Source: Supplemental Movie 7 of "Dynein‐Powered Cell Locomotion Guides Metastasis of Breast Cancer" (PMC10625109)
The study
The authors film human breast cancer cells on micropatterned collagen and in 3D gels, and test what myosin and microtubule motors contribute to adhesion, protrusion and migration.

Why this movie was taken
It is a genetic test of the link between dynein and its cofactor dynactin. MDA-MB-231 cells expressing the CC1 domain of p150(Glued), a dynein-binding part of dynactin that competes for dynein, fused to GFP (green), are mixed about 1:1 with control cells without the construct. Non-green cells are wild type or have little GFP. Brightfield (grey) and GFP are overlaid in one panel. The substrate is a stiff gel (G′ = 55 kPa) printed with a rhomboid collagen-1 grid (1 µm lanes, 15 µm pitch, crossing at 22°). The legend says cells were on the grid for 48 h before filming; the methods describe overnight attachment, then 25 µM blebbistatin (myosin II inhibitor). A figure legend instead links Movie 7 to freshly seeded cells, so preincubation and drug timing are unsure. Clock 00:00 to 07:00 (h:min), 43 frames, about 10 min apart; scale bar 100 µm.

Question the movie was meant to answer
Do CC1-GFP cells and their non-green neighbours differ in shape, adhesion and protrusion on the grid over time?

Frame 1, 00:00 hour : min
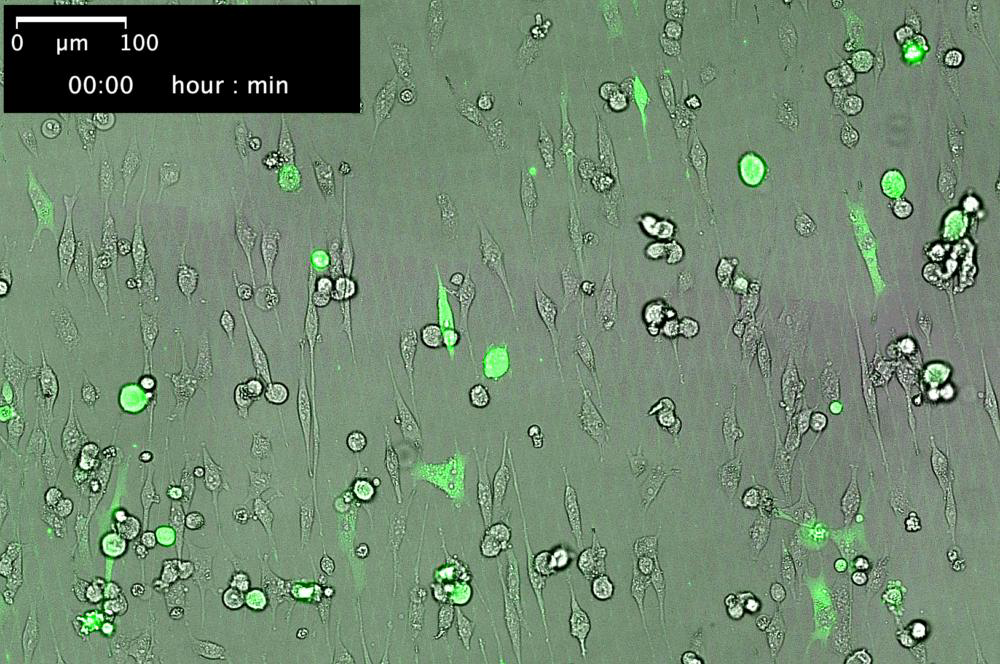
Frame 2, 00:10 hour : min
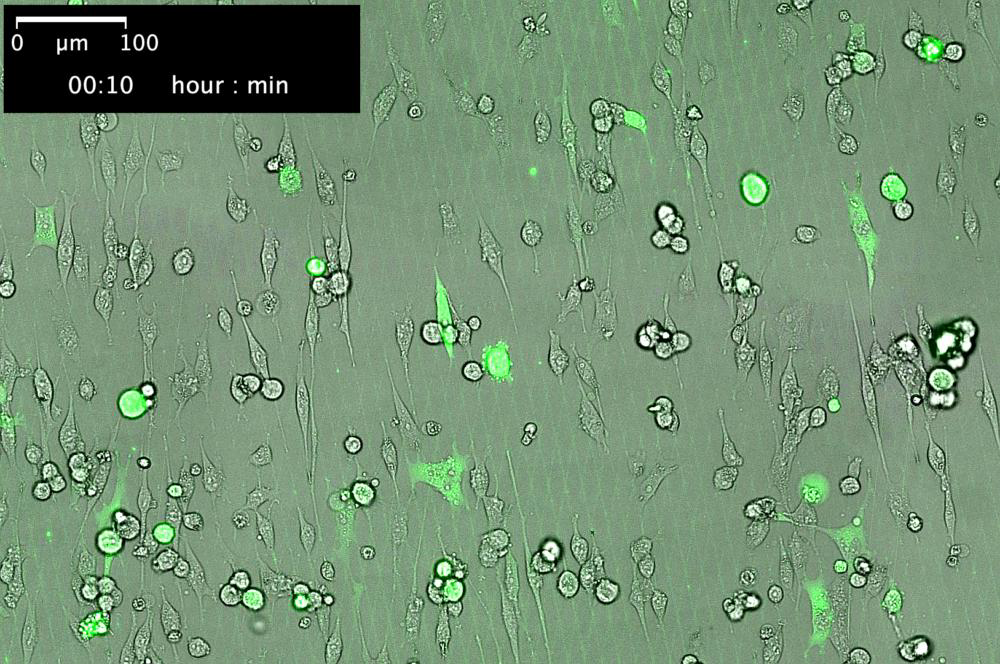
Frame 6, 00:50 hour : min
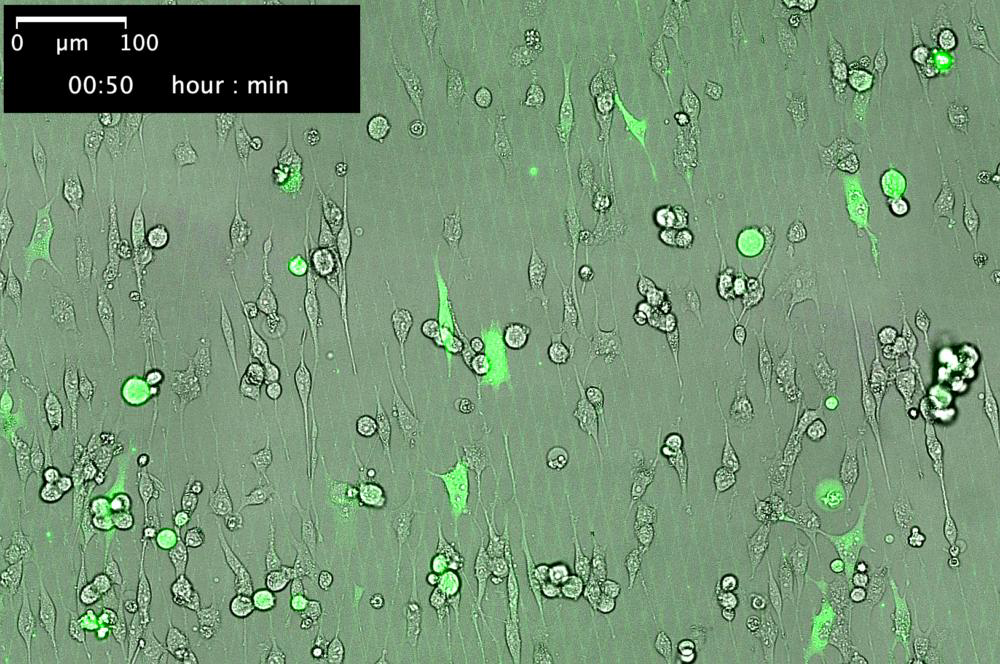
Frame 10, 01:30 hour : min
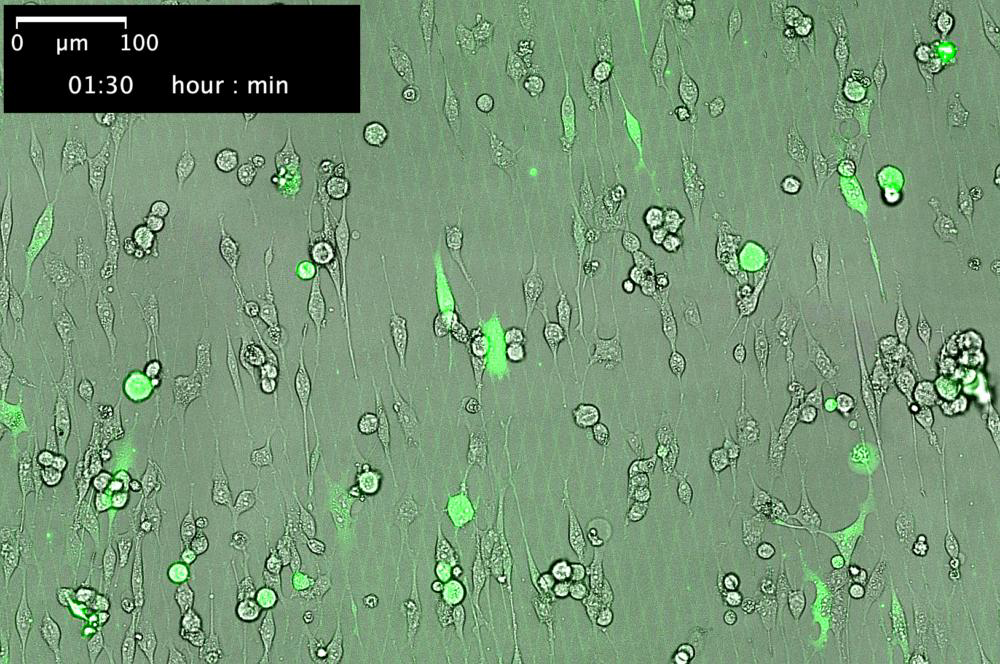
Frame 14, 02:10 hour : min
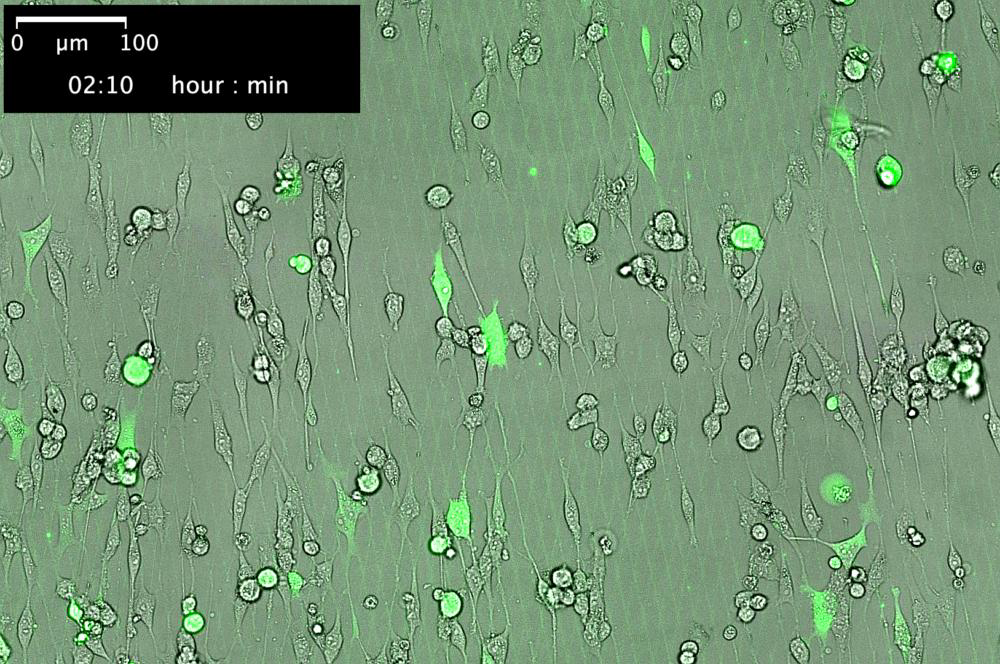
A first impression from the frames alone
Rounded CC1-GFP cells travel far along the lane axis, in different directions, without forming a process. Frames: contact-sheet estimates with identity followed by eye. The upper right-centre sphere moves about 80 µm one way from 00:00 to 01:30. The left sphere moves roughly 80-90 µm the other way by 04:30, mostly after 01:30. The former triangle, round by 03:10, moves roughly 150 µm by 06:20 while the upper-right sphere moves about 50 µm in the opposite direction. A fixed GFP speck and the sphere that rounded by 02:00 barely shift, so stage drift is excluded. Out-of-focus floating material crosses the field at 02:10-02:40 the opposite way to the left sphere, so one bulk flow cannot explain all of this. Inference: the spheres may be carried on neighbouring or underlying spindles, towed by thin fibres, or moved by weak-adhesion amoeboid motility. The notes mostly treated such shifts as loose anchorage. If the motion is directed, rounding does not mean loss of transport along collagen.

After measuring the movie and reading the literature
Some rounded cells ride with crawling neighbours
Four rounded breast cancer cells marked for a dynein-blocking fragment moved about 70 to 160 micrometres along the collagen lanes, and in one of the four a crawling neighbour stayed attached and moved with it over the whole run, but who does the pulling is untested.

Untested first: no measurement here shows which cell exerts force, and the cleanest number in my first version was wrong. The template meant to follow the spindle under the many-cornered cell had moved onto the sphere itself, so its perfect agreement is withdrawn. The debris template in a check also failed. What follows uses segmentation and readings from the image sheets.

Four of four named rounded cells did move, about 83, 94, 162 and 69 µm, along the lane axis and in both directions, while a fixed speck stayed within 4 px. Such journeys are exceptional: 3 of 32 GFP+ round tracks exceed 40 µm net, and GFP+ round objects as a group move less per hour than GFP- ones, 8.7 against 15.3 µm. Only the large ones match in axial spread (17.7 and 17.5 µm). The travel is therefore not a special property of CC1 cells.

The case for carriage differs between cells. In one of four, the many-cornered cell, a non-green spindle stays in contact and ahead, both moving about 55-60 µm. The left sphere hangs from the trailing fibres of a spindle, but covers about 67 µm while the spindle covers 42. The triangle cell covers 41 µm while the spindle touching it covers 11, then moves with a refractile clump. In both, a shortening thread fits better than simple riding, and either cell could be shortening it. The upper right-centre sphere covers 46 of its 83 µm before any carrier can be seen.

Across the field, round objects nearly touching share axial movement (r 0.63, shuffled maximum 0.23) and those more than 60 px apart do not. This argues against a common flow and for mechanical coupling, without naming the motor.

Repeats are weak. In Movie 8 one round GFP+ cell is joined to a spindle but leads it. In Movie 3, without CC1, one of two pairs co-moves over a short distance with a doubtful template, and contact correlations in both movies are low.

The source paper shows these cells in Fig. S4b and measures only length and width; I found nothing on their transport. The nearest paper opened describes non-adherent followers in keratocyte sheets. I put carriage by neighbours or clumps at about 65% as the main cause of these four runs. It is an ordinary kind of event, useful mainly as a caution against reading the movement of round cells in crowded fields as migration.

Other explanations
Drift: excluded by the fixed speck and opposite moves, under 1%.
Bulk flow: unlikely as a common cause; objects over 60 px apart are nearly uncorrelated. Local flow on one loose cell is untested, and could fit the first sphere; about 5%.
Self-propelled rounded motility: about 15%. For: the first sphere's 46 µm with no visible carrier; the Movie 8 sphere leads its spindle and has a small stub in front. Against: GFP- round objects and small ones move as much, though I did not prove which are dead.
Contraction of a shared thread, pulled by either cell: about 15% as main cause. For: shrinking gaps in 2 of 4 cells (left, triangle). Ownership of the thread is not resolved.
Mitosis or death may explain rounding, not the motion; neither was marked.

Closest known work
PMC8918985 (opened, passages): fish keratocyte sheets include non-sticky cells lacking substrate adhesion which follow leaders. Same: poorly attached cells moving with adherent ones. Differs: cohesive sheets, no dynein block, no collagen lanes. PMC10625109 (source, opened): CC1 suppresses dendritic protrusion; myosin plus dynein inhibition gives arrest and detachment; nothing found on carriage. PMC7200163 and PMC10760762: only search openings seen; collective clusters and leader cells on aligned collagen. Left as new: only the setting, rounded MDA-MB-231 cells in a mixed CC1 culture on a collagen grid. Six searches in all; absence is weak evidence.

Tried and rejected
Withdrawn after checking coordinates: the many-cornered partner lockstep (self-tracking) and debris template (slid off). Weak and not relied on: left-spindle template (scores 0.2-0.5), triangle sphere and spindle templates, both Movie 3 pairs. Whole-field phase correlation jumps up to 4 px because cells dominate it. Contact correlation for large GFP+ cells alone is thin and mixed: r 0.31 (n 7), 0.71 (24), 0.27 (7), 0.70 (12), -0.10 (22) from 14 to 60 px. Contact correlation in Movies 8 and 3 is weak, 0.24 and 0.18. Tests not run, call limit reached: hand-marked carrier tracks in every frame, and a live/dead split of round objects. Not possible from the file: z-position and membrane label.

